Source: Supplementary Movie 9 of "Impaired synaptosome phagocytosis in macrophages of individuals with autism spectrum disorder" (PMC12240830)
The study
The authors grow macrophages from blood monocytes of adults with autism spectrum disorder and typically developed (TD) adults, feed them synaptosomes (purified synaptic fractions) from human iPSC-derived neurons, and measure uptake. They also test the role of candidate surface receptors.

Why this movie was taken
It belongs to a knockdown experiment. The cells are macrophages differentiated with M-CSF from one TD donor (TD10), transfected on day 3 with siRNA against the receptor CD209 and collected on day 6. Companion movies show non-targeting siRNA and sham treatment. Synaptosomes labelled with pHrodo Red, a dye that brightens in acidic compartments, were added just before filming. This is a single-panel phase-contrast view (printed label "Filter: Ph"), so the dye's fluorescence is not shown; it was recorded in a separate Texas Red channel. 20x objective, one image every 9 min for 90 min (11 frames). Scale bar 10 µm, lower left.

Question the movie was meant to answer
How do macrophages treated with CD209 siRNA look and behave while exposed to synaptosomes, and does the treatment affect uptake when compared with the control movies and the fluorescence channel?

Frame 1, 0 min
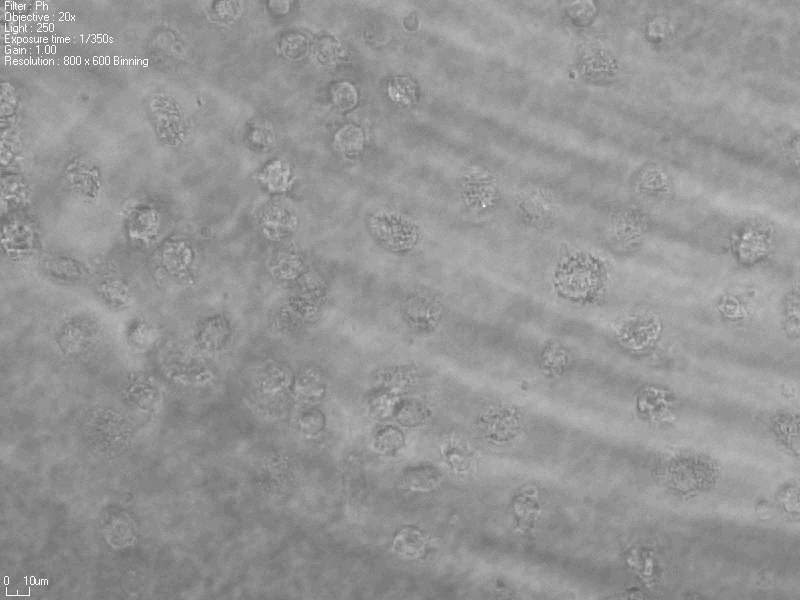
These are human macrophages that M-CSF has driven from blood monocytes, professional phagocytes now meeting synaptic debris. In general, such a cell binds a particle through surface receptors, pushes actin-driven membrane around it, and acidifies the resulting phagosome as it fuses with endosomes and lysosomes; that acidification is what brightens pHrodo. CD209 (DC-SIGN) is a C-type lectin known to bind mannose- and fucose-rich glycans, so it could tether glycoproteins on synaptosomes. The siRNA should have lowered its level, although nothing here shows how far, and other receptors may compensate.

At the start, the macrophages sit singly or in small clusters, mostly round to oval and roughly 10 to 25 µm across, with few obvious long processes. The larger ones have coarse, granular interiors, consistent with abundant vesicles and ruffled surfaces, while a few smaller, smoother, rounder cells are probably less spread, less mature or stressed by transfection. Some cells look faint, probably because they lie at a different focal depth. Synaptosomes, typically about a micrometre or less, cannot be identified confidently, and the granules cannot be called cargo, since the particles were only just added. This frame is therefore a baseline for shape and motility; uptake must be judged from the fluorescence channel and control movies.

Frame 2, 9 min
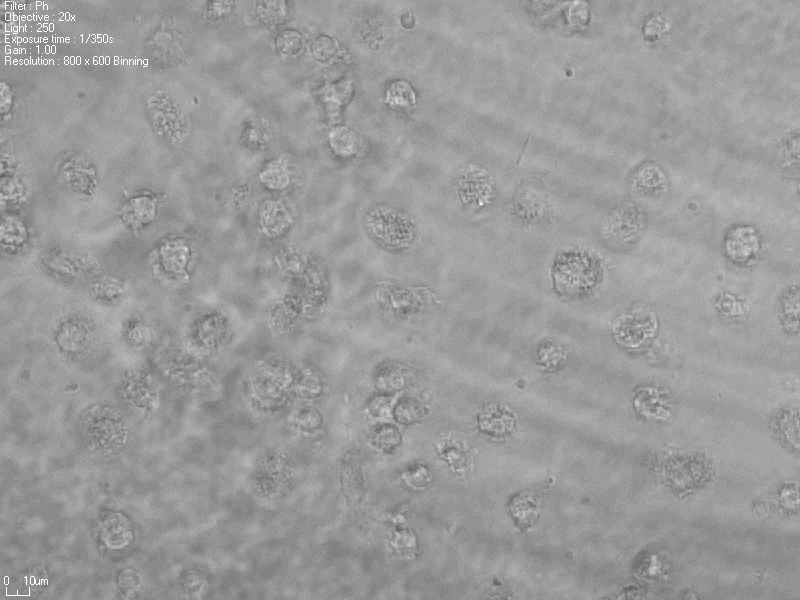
The macrophages are attached and actively remodelling their edges, but few of them travel. Over 9 minutes most keep their place relative to their neighbours, while a minority change shape. One of two neighbouring rounded cells has drawn out into a narrow form that now reaches toward the other, and a formerly compact oval cell has put out thin, irregular extensions on opposite sides. In the central-left cluster, the overlapping cells lie along a curve much as they did at the start, so their clearer outlines need not mean that they have moved. Actin-driven ruffling and protrusion probably underlie the shape changes; in macrophages generally, the same machinery samples the surroundings and captures particles, but it also runs without cargo, so this is not evidence of synaptosome binding.

Many cells look crisper, and some faint ones are now clear, which is mostly a focus change and should not be read as spreading or new granules. The cells thus remain motile at their margins after the CD209 siRNA, but uptake cannot be judged here.

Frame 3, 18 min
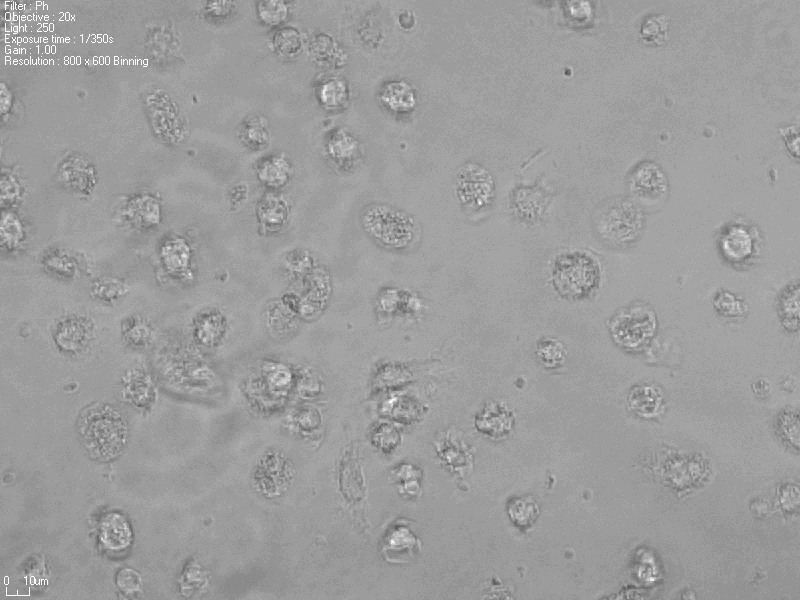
The macrophages are cycling their edges, pulling some protrusions back while others extend. The narrow cell that had reached toward its neighbour has rounded up, leaving a clear gap between the two, and the cell with extensions on opposite sides is now a compact, two-lobed body. Both therefore retracted within 9 minutes, which fits exploratory protrusion: actin pushes the membrane out, then actomyosin contraction probably draws it back when adhesion does not hold. Neither contact nor extension led to lasting spreading or migration.

Elsewhere, a granular cell in the left-central group now shows a broad, thin margin, probably a lamella, and an elongated cell near the central cluster has fine processes at both ends. Sharper focus may have revealed part of both. The central cluster has also rearranged. A bright round body over one large cell could be a ruffle, a vacuole or an overlying cell; it cannot be called a phagosome. CD209 siRNA has not abolished edge motility, but uptake remains unresolved.

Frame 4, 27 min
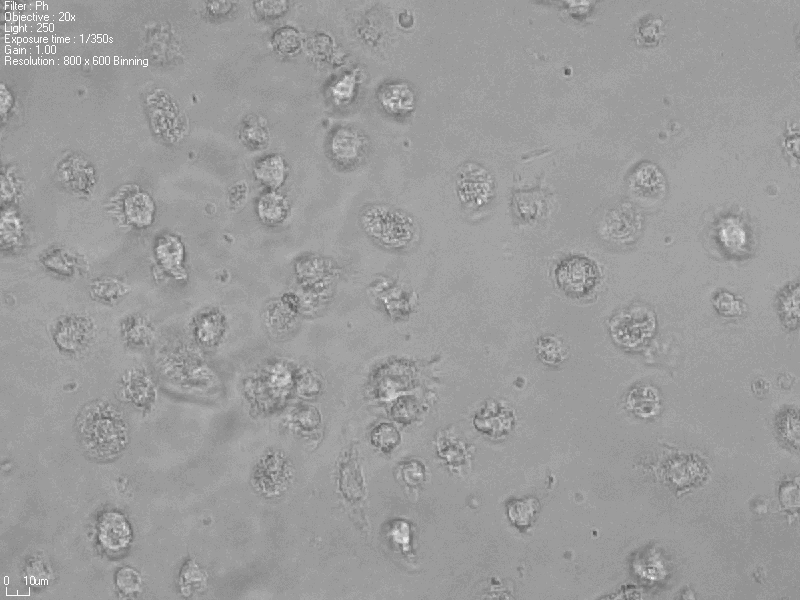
The macrophages keep reshaping their margins while most stay anchored, so their actin activity is local and is not driving sustained migration. In the left-hand group, one cell has gathered its body to one side and shows a ribbed, fan-like fringe on the other, probably a lamella or folded ruffle. In the central cluster, the upper cell looks broader, with a ragged fringe, and the curved group above and to its left has lost its arc, so neighbouring cells are still shifting against one another. The rounded, bright cell on the right shows a wider thin skirt, which may be early spreading, though a focus change could contribute.

The broad-margined cell and the elongated cell with fine processes have both kept their shapes, suggesting better-anchored extensions than those retracted earlier. The bright round body has lost its clear outline, making a stable vacuole less likely than a ruffle or overlying cell. CD209-siRNA-treated cells thus remain dynamic, but no engulfment can be identified.

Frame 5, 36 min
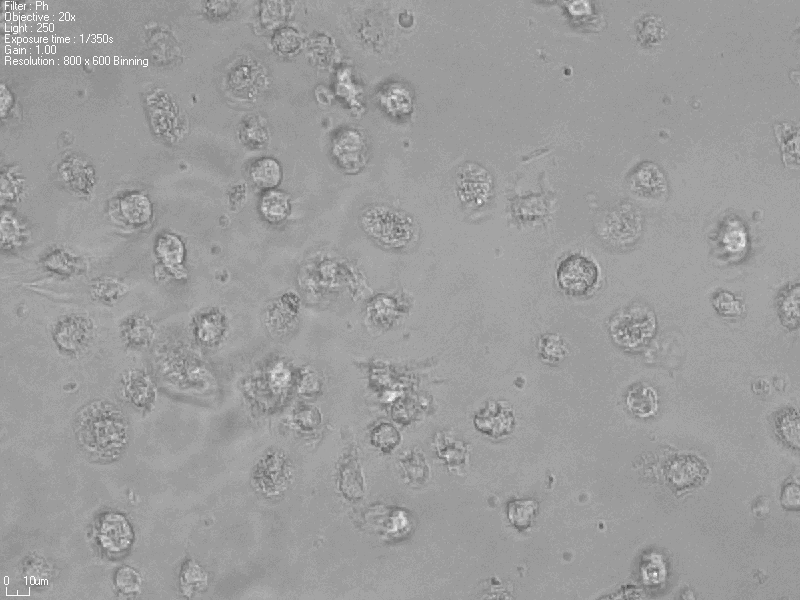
The macrophages are still protruding and retracting out of step with one another, as expected if each cell sets its own balance of actin assembly, adhesion and contraction. In the curved group, overlapping cells now form a broad, flattened arc that extends away from the darker neighbour; their boundaries are hidden, so the spreading cannot be assigned to one cell. A nearby two-lobed cell has gathered into a rounder body. The ribbed fan in the left-hand group has drawn in to a smoother, narrower skirt, so it behaved like a transient ruffle or lamella. Lower down, a compact bright cell has put out a broad, thin margin on one side.

A granular cell with a folded margin now occupies previously empty substrate near the upper group. It either crawled in or settled from the medium; nine-minute sampling cannot distinguish these. The skirt I read as possible early spreading on the right has narrowed, so sustained spreading now looks unlikely there. None of these movements identifies synaptosome uptake.

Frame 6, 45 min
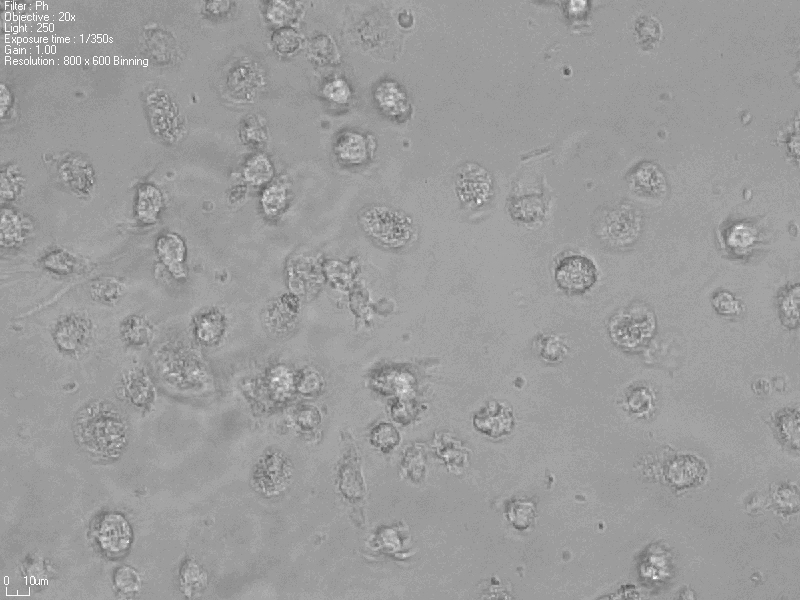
The main change is that one macrophage has crawled into its neighbours' group, while other cells mix retraction with protrusion. The formerly separate rounded cell beside the curved group has moved about 15 µm to join it, and the arc has given way to a chain of granular bodies with an irregular tail. In the paired fluorescence view of this field, a pHrodo-bright cell makes the same shift, which supports the cell's identity. Such travel needs new adhesion at the front and release at the rear, so CD209 siRNA has not abolished crawling.

A rounded cell to the upper left has become a narrower oval, leaving thin strands at its base, either retraction fibres still stuck to the substrate or new leading protrusions. The lower cell has lost its broad one-sided margin, whereas the right-hand cell has extended an angular skirt again, so its spreading is cycling. The touching round pair has become rougher-edged and less circular, with neither cell engulfing the other. Many granular cells hardly changed. In phase contrast alone, no synaptosome capture is identifiable.

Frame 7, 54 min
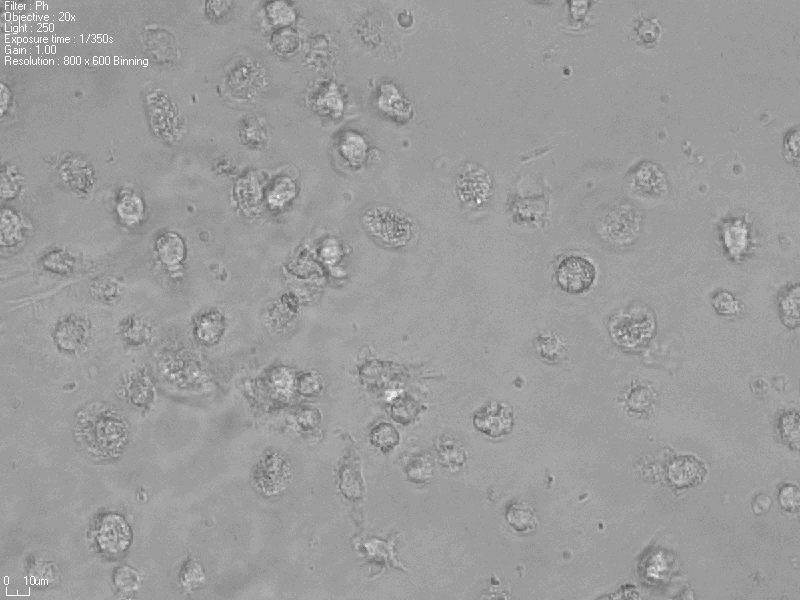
The macrophages keep switching between contraction and spreading, and one of them has again crawled some distance. The chain of granular bodies has lost its irregular tail and become a compact, overlapping cluster. In the paired fluorescence view, the pHrodo-bright cell at the chain's tail end has left its place, and the nearest labelled body is now more than 20 µm away, so this cell climbed up among its neighbours at 2 µm/min or more; contraction of a stationary chain would not account for that. The touching pair now lies side by side, one partner flatter and more granular, the other rounded with a thin skirt. A cell above and to the right of them has spread a broad lamella around its body, while the far-right cell has again lost its angular skirt and kept only a short, spiky fringe.

The lower cell that had drawn in its margin is now star-shaped with several pointed processes, from either new protrusion or retraction around remaining adhesions. The upper-left oval cell has shifted several micrometres toward its basal strands, so these were more likely leading-side protrusions than retraction fibres. The bright body in the compact cluster could be a rounded, overlapping cell, so its brightness in phase contrast is not evidence of uptake.

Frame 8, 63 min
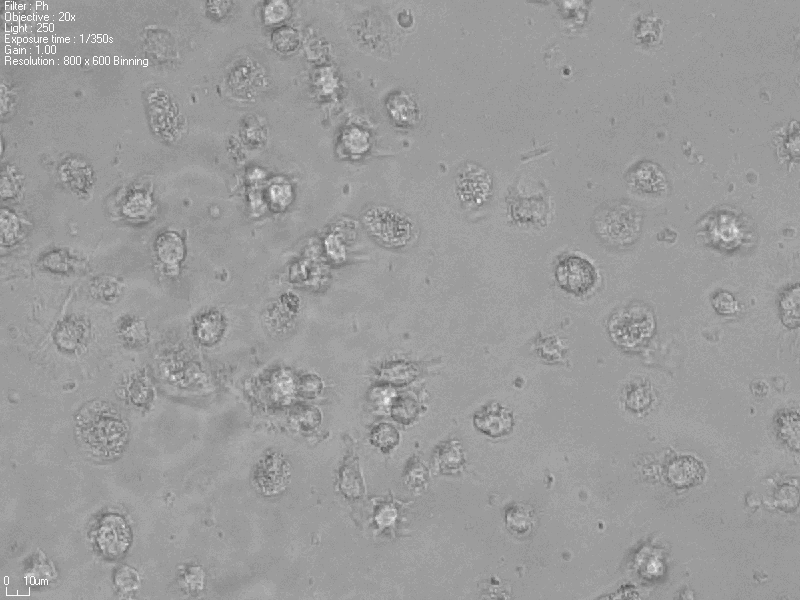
The macrophages continue to alternate between contraction and spreading, and several shapes adopted by 54 minutes have already reversed. The compact central cluster has opened into a diagonal chain whose upper end now lies beside the large granular oval cell, so its packing was temporary. In the side-by-side pair, the flatter partner has narrowed into a lobed strip and the other has rounded up and lost its skirt. The cell above and to the right of them has withdrawn its broad lamella, leaving a thin straight process at its base, either a retraction fibre or a filopodium.

Others did the opposite: the upper-left cell has widened at its base, and the far-right cell has regained a broad skirt, its third such cycle. The star-shaped cell now has a rounded body with radiating spikes about 15 µm from its former position, so it probably crawled, as one member of the central group did earlier. Most large granular cells barely changed. The field thus holds a small crawling, reshaping population and a nearly static one, a difference in motility whose cause this view cannot show; it does not identify synaptosome uptake.

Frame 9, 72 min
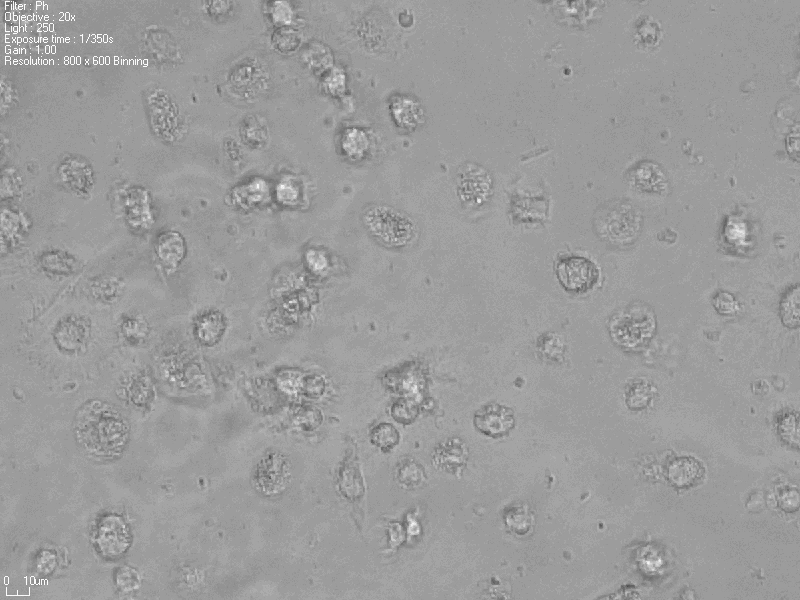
The more active macrophages are mostly pulling in their margins, so contraction again outweighs protrusion in this interval. The star-shaped cell has lost its radiating spikes, and two small, bright, adjoining bodies now lie about 10 µm away; it probably contracted into two lobes, but overlapping cells are possible, and nothing shows division or engulfment. The far-right cell has withdrawn its skirt once more, and several other spiky cells are smoother and rounder.

The diagonal chain has drawn away from the large oval cell. Its upper member has rounded up with a faint skirt still toward that cell, while the lower members have reached the formerly separate granular cell, so these contacts remain temporary. Against the trend, the narrowed partner of the pair has broadened again, and a spindle-shaped cell has a longer thin tail. The CD209-siRNA-treated cells stay dynamic, but this view still cannot show whether uptake is reduced.

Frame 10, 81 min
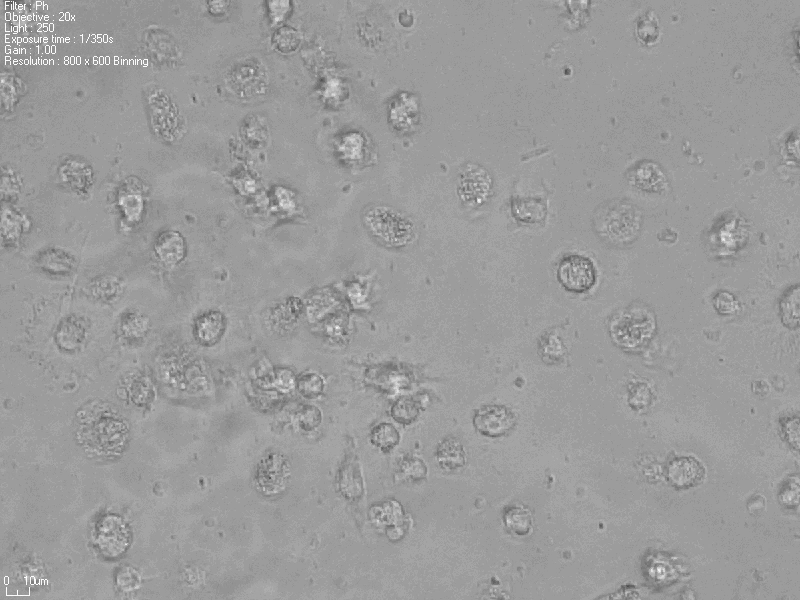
The balance has swung back toward protrusion in the active macrophages, so the contraction at 72 minutes was another passing phase. The diagonal chain has left the granular cell it had reached. The formerly rounded upper member is now a spiky cell at the group's far edge, about 20 µm away, and the paired fluorescence view shows a second pHrodo-bright member shifted by a similar distance in a similar direction. The two therefore crawled at roughly 2 µm/min, while a broad, flattened body beside them carries little pHrodo signal and is probably a third cell.

Both partners of the touching pair have become angular with pointed edges while their bodies moved from about 13 to 18 µm apart, suggesting tension across the remaining contact. The far-right cell has spread a ragged margin again. The two small bright bodies have given way to a larger granular body with a rounded lobe, which favours reversible contraction or overlap over division. Conversely, the upper-left oval cell has largely lost its basal extension. Many large granular cells remain nearly static. Motility persists after CD209 siRNA, but this phase-contrast view cannot identify uptake.

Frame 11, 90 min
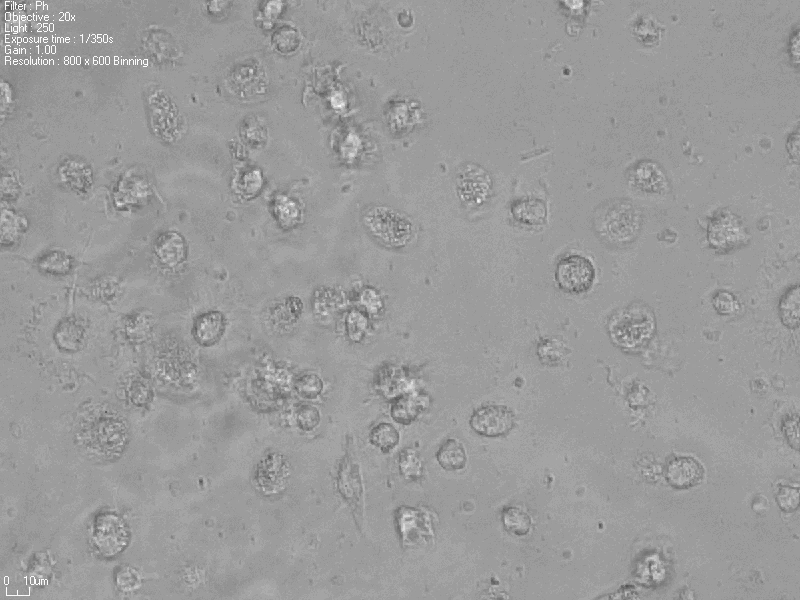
The active macrophages are still out of step at the end, with some contracting while others spread. The central group has condensed into three compact granular bodies, the broad, flattened one having drawn in. The angular pair has rounded up and a gap has opened between them; their bodies are hardly farther apart than before, so withdrawal of the bridging margins opened it, probably because contraction outlasted weak adhesions.

Conversely, the far-right cell has flattened into a broad, evenly granular body, and the upper-left oval cell has broadened again with a thin curved process beside it. The spindle-shaped cell has a fine tail at both ends. The lobed body below the centre has given way to an angular, folded cell about 10 µm away, probably the same cell after crawling. Many large granular cells have stayed almost in place.

Over 90 minutes, CD209-siRNA-treated macrophages remain attached, and an active minority stays dynamic, without sustained collective migration or widespread visible damage. Whether they take up fewer synaptosomes depends on the pHrodo signal and the control movies.

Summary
These human macrophages use actin to extend membrane and actomyosin to withdraw it; in macrophages generally, the same machinery samples the surroundings and engulfs particles. At 0 min they are mostly rounded, granular and attached, although poor focus limits that baseline. From 9 to 36 min, an active minority extend and retract narrow processes, fringes and lamellae while most cells hold their places. At 45 min a separate cell crawls about 15 µm into the central group, and by 54 min it has travelled at least another 20 µm among its neighbours. That group opens into a chain at 63 min, shifts about 20 µm at 81 min and ends as three compact bodies. The far-right cell repeatedly gains and loses its skirt, spreading at 45, 63 and 81 min and withdrawing at 54 and 72 min, and is broad and flat at 90 min. Below the centre, a cell probably crawls about 10 to 17 µm between late frames. Many large granular cells barely move. The population shows unsynchronised local remodelling with crawling by a few cells, and no engulfment can be identified in phase contrast.

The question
The movie answers the question partly. The frames from 27 to 90 min show that macrophages given CD209 siRNA stay attached, keep an active minority and show no widespread visible damage. The control movies suggest a difference: about one in six cell outlines here largely changed its internal pattern per 9 min, against about four in ten in both the non-targeting and sham fields. On uptake, phase contrast gives no answer, because granules and bright bodies could be vesicles, ruffles or overlapping cells. The paired pHrodo movie shows that many cells here still brighten, so uptake is not abolished. At 90 min the median signal per cell outline is about 9 grey levels, against 17 and 14 in the non-targeting and sham fields, but the distributions overlap and the difference is not statistically clear. With one field per condition and unknown knockdown level, neither difference can be assigned to CD209. Lower motility could itself reduce uptake.

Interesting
First, vigorously remodelling cells coexist with nearly static granular ones, and in the paired fluorescence movie the remodelling cells are generally the brighter ones (rank correlation between pattern stability and pHrodo signal about -0.5 at 36 min and -0.7 at 81 min). Active cells may meet more particles, uptake may stimulate movement, or both may reflect maturation; thickness may also affect brightness. The same trend is weaker in both control fields. I am confident in the association, not its direction. Single-cell tracking beginning before synaptosome addition would separate these.

Second, this field is calmer than either control field. CD209 siRNA may reduce motility, or the fields may differ in density, adhesion or mix of cell types. Confidence that the fields differ is good; confidence in the cause is low. Replicate fields, filmed with and without synaptosomes and matched to CD209 staining, would test this.

Third, some initially fringed cells end smoother-edged, including one to the right of the lower central group, spiky at 45 and 72 min but a smooth oval at 90 min. It stays dim for pHrodo, so heavy uptake is an unlikely reason; imaging stress or natural quietening remain possible. I am moderately confident in the change, but not in its cause. Live actin imaging at different light doses would test this.

